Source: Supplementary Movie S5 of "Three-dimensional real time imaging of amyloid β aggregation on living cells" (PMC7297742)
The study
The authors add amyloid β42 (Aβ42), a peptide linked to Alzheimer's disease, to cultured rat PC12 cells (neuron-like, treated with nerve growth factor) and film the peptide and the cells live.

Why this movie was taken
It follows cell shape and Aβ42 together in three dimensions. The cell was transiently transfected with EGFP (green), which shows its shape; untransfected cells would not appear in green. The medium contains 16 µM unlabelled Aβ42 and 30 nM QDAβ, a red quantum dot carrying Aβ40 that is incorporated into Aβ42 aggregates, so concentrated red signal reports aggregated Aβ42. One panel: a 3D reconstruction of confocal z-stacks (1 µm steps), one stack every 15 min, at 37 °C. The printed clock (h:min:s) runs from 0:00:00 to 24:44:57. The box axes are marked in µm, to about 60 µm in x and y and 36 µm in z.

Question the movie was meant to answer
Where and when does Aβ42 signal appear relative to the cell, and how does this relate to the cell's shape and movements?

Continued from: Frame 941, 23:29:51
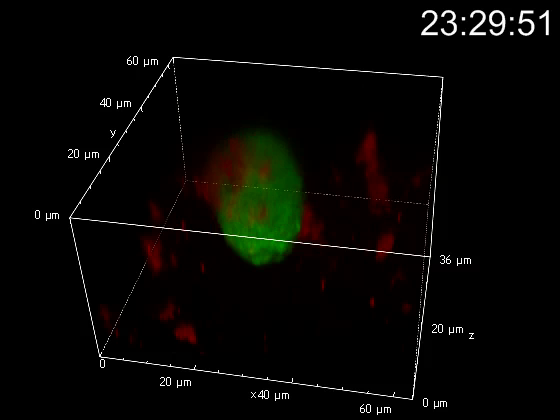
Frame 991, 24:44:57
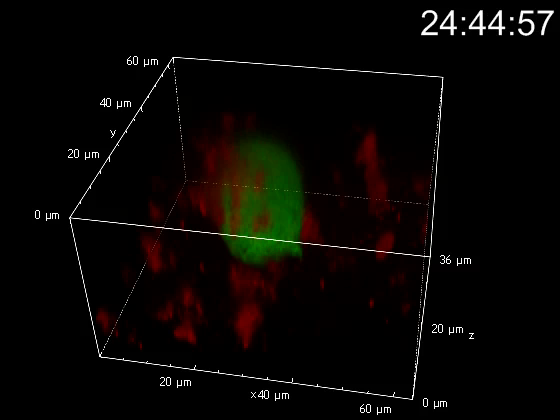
Aggregated Aβ42 now crowds closer around the PC12 cell. QDAβ along one flank nearly doubles in area in this view between 23:30 and 24:45, with broad patches over the soma at 24:00 and signal beyond its upper outline at the end. From above, patches hug both sides of the soma and grow steadily, which fits aggregates building against this cell and the substrate beside it, while dense puncta remain within its outline without further gain. A more mobile part also appears: at 24:30 a faint sheet seems to wrap beneath the cell, and by 24:45 a tapered column replaces it. Both lie in front of the cell; the column is a tongue reaching in from the volume's edge to about 10 µm from the soma. Drifting aggregates or a thin coated neighbour would fit.

The EGFP soma stays put and cycles from lobed and knobbly to a blunt underside with one pointed corner. The parts that vanish at 24:00 and 24:30 are masked, since from above its rounded outline stays complete. The movie ends with a cell that has kept its EGFP, still remodels its cortex and has not re-extended a neurite; in a companion recording, a dying cell loses EGFP and leaves a coated body. Rounding began long before this crowding but after peptide had started to load the cell.

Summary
NGF-treated PC12 cells generally extend and move processes by coupling actin assembly, adhesion and actomyosin contraction. Aβ42 meanwhile nucleates and grows into aggregates, which QDAβ reports. At 0:00 the EGFP cell has one long neurite with a probable growth cone, a short opposite stub and no aggregate; by 2:30 the soma has moved up to the neurite's former tip. Ruffled, fingered fronts then form and withdraw as it moves forward, rearward by 5:15, forward by 6:45 and about 11 µm rearward at 8:15–8:30. It rounds by 9:30 and stops migrating after about 10:30, yet still builds a large fan at 11:45 and flaps at 13:30, 15:30 and 19:00. A top view of the same stacks shows QDAβ puncta within the cell outline from about 1:00, rising until about 16:30, then levelling off. Patches at its rim spread from 17:30 and crowd both flanks by 24:45. Other large QDAβ-labelled bodies, probably untransfected cells or fragments, move through the volume's edges. The cell ends rounded and EGFP-filled.

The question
Partly answered. The signal appears in three places. First, puncta accumulate within the cell's outline, hidden here by the opaque EGFP surface: toward the trailing end at 1:00–2:00, then mostly toward the leading end at 2:30–5:00 and 8:15–9:30. They spare a probable nucleus, which suggests uptake. Second, external deposits become distinct ahead of the cell by 3:30, but from above they lie beside it at the volume's edge; protrusions come close around 6:15–7:00. Third, aggregates build at the rim of the rounded cell, weakly from 11:00 and strongly after 17:30. Tip collapse precedes distinct puncta, while rounding and lasting loss of migration follow hours of accumulation. That order is compatible with peptide hindering adhesion, but migration continues under load for hours. One cell without an untreated control cannot separate peptide effects from ordinary retraction or imaging stress.

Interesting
First, cell-associated QDAβ tends to sit toward the active front during migration. It could be vesicles ahead of the nucleus or aggregates on protruding membrane; sure of the pattern in those periods, unsure of the location. Use surface quenching or a pH-sensitive Aβ probe with a LysoTracker and dynamin inhibition, plus a control without QDAβ for autofluorescence.

Second, migration and cortical remodelling separate: after about 10:30 the soma nearly stops, yet a 10 µm fan, flaps and blebs continue. Adhesion may fail before actin dynamics. The behaviour is clear, the mechanism uncertain. Compare untreated and Aβ42-treated cells using traction microscopy, paxillin and F-actin markers and a viability dye.

Third, QDAβ outlines cell-sized bodies that come and go, notably at 15:15, 17:45, 22:30 and 23:15. They seem to touch or underlie the EGFP cell in this view but stay about 13 µm or more away from above. Fairly sure the material moves, less sure it is cellular. Label all membranes and nuclei, and image faster over a wider field.

